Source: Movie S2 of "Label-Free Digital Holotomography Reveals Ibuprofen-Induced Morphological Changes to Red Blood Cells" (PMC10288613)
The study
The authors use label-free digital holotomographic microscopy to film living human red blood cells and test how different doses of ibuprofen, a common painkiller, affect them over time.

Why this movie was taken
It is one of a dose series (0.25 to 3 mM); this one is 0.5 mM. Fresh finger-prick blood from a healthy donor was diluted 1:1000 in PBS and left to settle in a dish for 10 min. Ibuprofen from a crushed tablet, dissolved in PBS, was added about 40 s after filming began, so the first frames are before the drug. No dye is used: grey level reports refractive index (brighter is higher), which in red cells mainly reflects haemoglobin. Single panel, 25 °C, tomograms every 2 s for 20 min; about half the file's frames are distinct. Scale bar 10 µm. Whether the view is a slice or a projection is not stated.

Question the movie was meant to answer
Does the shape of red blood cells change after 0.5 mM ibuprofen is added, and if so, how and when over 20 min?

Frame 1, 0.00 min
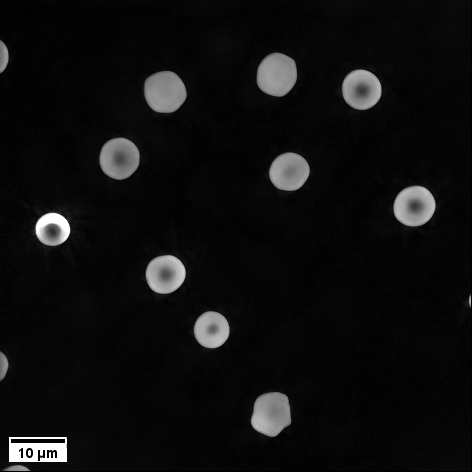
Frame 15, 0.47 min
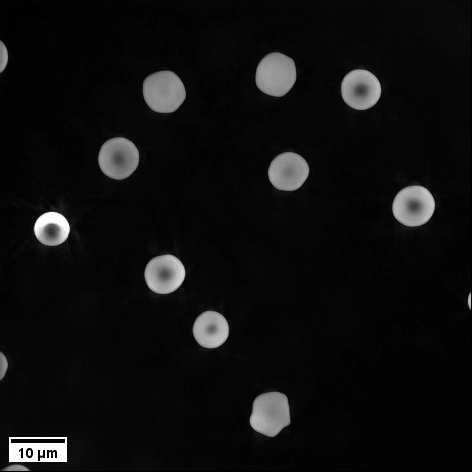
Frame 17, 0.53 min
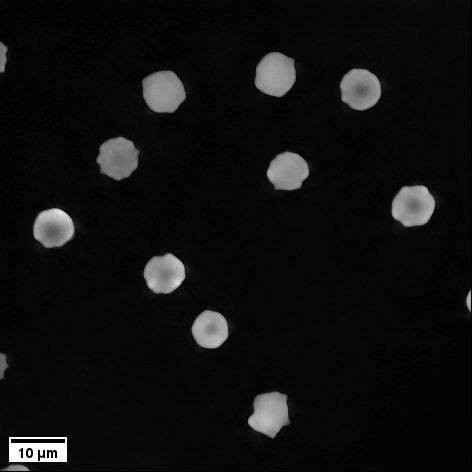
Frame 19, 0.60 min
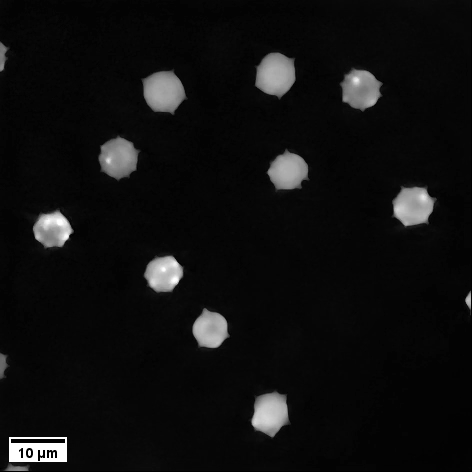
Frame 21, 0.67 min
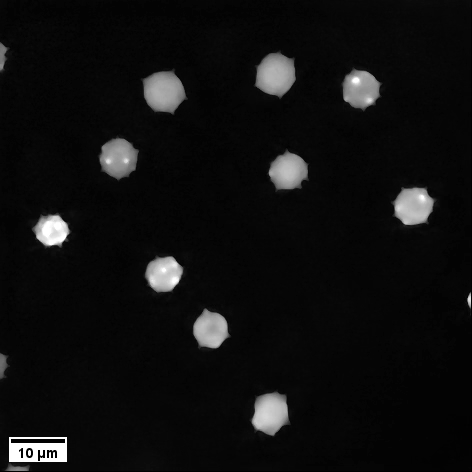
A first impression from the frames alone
Pre-dose grey level appears to predict recovery better than pre-dose shape. Frames: the five cells with the highest rim signal before dosing all end as dimpled discs. The five dimmer, flatter-looking cells all end angular or with a face spicule. Shape alone fails twice: the cell above the cup began dimpled but dim and did not recover fully, while the cup was not a discocyte but was bright and became a disc. The two groups are interleaved across the field, so a simple drug gradient is unlikely. Inference: thickness, haemoglobin concentration, surface-to-volume ratio or adhesion to the dish may set how readily spicules are released. The pattern was found after the fact in ten cells, and grey level mixes concentration with geometry.

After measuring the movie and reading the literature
Bright-rimmed red cells tend to lose spikes better
In two low-dose ibuprofen films (20 red blood cells), 8 of the 10 brighter-rimmed cells but only 4 of the 10 dimmer ones ended classed as normal, a loose and statistically unsettled link in which brightness mostly reflects cell thickness and shape.

Red cells given 0.5 mM ibuprofen spike within seconds and mostly smooth out in about five minutes. The first reader saw that the five brightest-rimmed cells all ended as dimpled discs and the five dimmer ones did not.

The main test is not decisive. Using the paper's printed 20-min classes, the brighter half ends normal in 5 of 5 cells at 0.5 mM but in 3 of 5 at 0.25 mM; the dimmer half in 2 of 5 each time. Pooled, 8 of 10 against 4 of 10 (p 0.17). Neither film is significant alone. The tests that would show cause (volume and contact area from tomograms, density-sorted cells, another donor, a non-stick dish) cannot be run here.

The brightness ranking itself is real. Rim grey before dosing is 153-214 in one group and 132-148 in the other, a gap of four levels; whole-cell mean grey overlaps, and dimple depth separates the same groups almost as well. "Grey better than shape" therefore rests on one cell. Two of the five dim cells never had a dimple and came back close to their own angular outline; the paper counts them as normal.

A graded outcome gives more support. Rim grey tracks leftover contour roughness, corrected for baseline, in both films (rho -0.72 and -0.88), and still does so among cells that had a dimple (-0.86 in both, n 7 and 8); without the saturated cup the 0.5 mM value weakens to -0.62, p 0.08. Rank prediction of the paper's classes is 0.81 and 0.84, pooled permutation p 0.007, about 0.04 after allowing for six predictors. The end brightness of face spicules is not related to rim grey. At 1.5 mM none of 12 cells recovers.

What brightness means is clearer. In 18 of 20 cells grey falls steeply as the cell spreads while total grey stays within about 10%, so the view behaves like optical thickness. Total grey, the nearest stand-in for haemoglobin, does not predict recovery. I read rim grey as geometry. Looser seating of bright cells is only an inference: they move and rearrange more, but several of these correlations fail at 0.5 mM, weaken with other frames, and dim cells do not shrink less.

The source paper shows which cells stay spiked (Fig. 4) and population fractions (Fig. S6), but in what I read and viewed it does not link recovery to the state before dosing. Searches found nothing closer, with limited reach. This is a modest lead in twenty cells, not an established predictor.

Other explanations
1. Chance and post-hoc grouping (about 25%). For: 20 cells, pooled 8/10 vs 4/10, p 0.17; neither film significant alone; six predictors; both films probably one donor. Against: rim measure carried unchanged to the second film; continuous outcome rho -0.72 and -0.88; pooled permutation p 0.007 uncorrected.
2. Baseline carry-over (contributes; seen in 2 of 5 dim cells). For: pre-dose vs end roughness rho 0.82 at 0.5 mM. Against as sole cause: rim still tracks baseline-corrected roughness, also without the dimple-free cells.
3. Haemoglobin concentration or cell age (about 10%). For: denser cells would look brighter and smaller. Against: grey changes within a cell in minutes as it spreads; integrated grey fails. Concentration not isolated from geometry.
4. Size or surface-to-volume (about 10%). For: area AUC 0.96 at 0.25 mM; for end roughness, rim|area and area|rim partials are equal (-0.36, 0.38). Against: area AUC 0.57 at 0.5 mM; for baseline-corrected roughness rim|area -0.56, area|rim 0.16. Volume not measurable.
5. Drug gradient: unlikely (inference); outcomes are interleaved in both fields.

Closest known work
Nearest, opened: PMC10288613 (the source), same cells, per-cell classes and incomplete recovery. What is left as new is only the link between pre-dose rim brightness and recovery. PMC10252257 (opened, passages): density/age-fractionated red cells differ in flow shape; same idea that pre-existing properties set shape, no drug spicules or recovery. PMC10813235 (opened, passages): echinocyte proportion differs between donors at rest and rises with Yoda1; no single-cell prediction. PMC6474605, PMC6930264 (abstracts only): mechanical shape models. PMC8906515, PMC5989133 (abstracts only): small or low-area stored red cells; storage, not drug recovery. Nine searches, open-access titles and abstracts only.

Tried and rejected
Area, integrated grey, centre/rim and baseline roughness as predictors do not work consistently in both films (centre/rim AUC 0.67, 0.60). End face-spicule brightness is unrelated to rim grey (rho 0.03, -0.18); retained face spicule as a yes/no outcome gives AUC 0.81 and only 0.71. Its change from baseline correlates (-0.72 pooled) but includes pre-dose texture of bright cells. Change in dimple is not predicted in the expected direction (rim vs change in centre/rim +0.36). "Grey beats shape" for the reader's groups: 1.00 vs 0.96, one cell. Reduced contraction as a sign of adhesion: not supported. Artefacts: no near-identical decoded frames, common drift under 1 px (main), saturation only noted in the cup before dosing and slightly in the lowest cell's spicule at the end. A check returned nothing; rerun as a check.

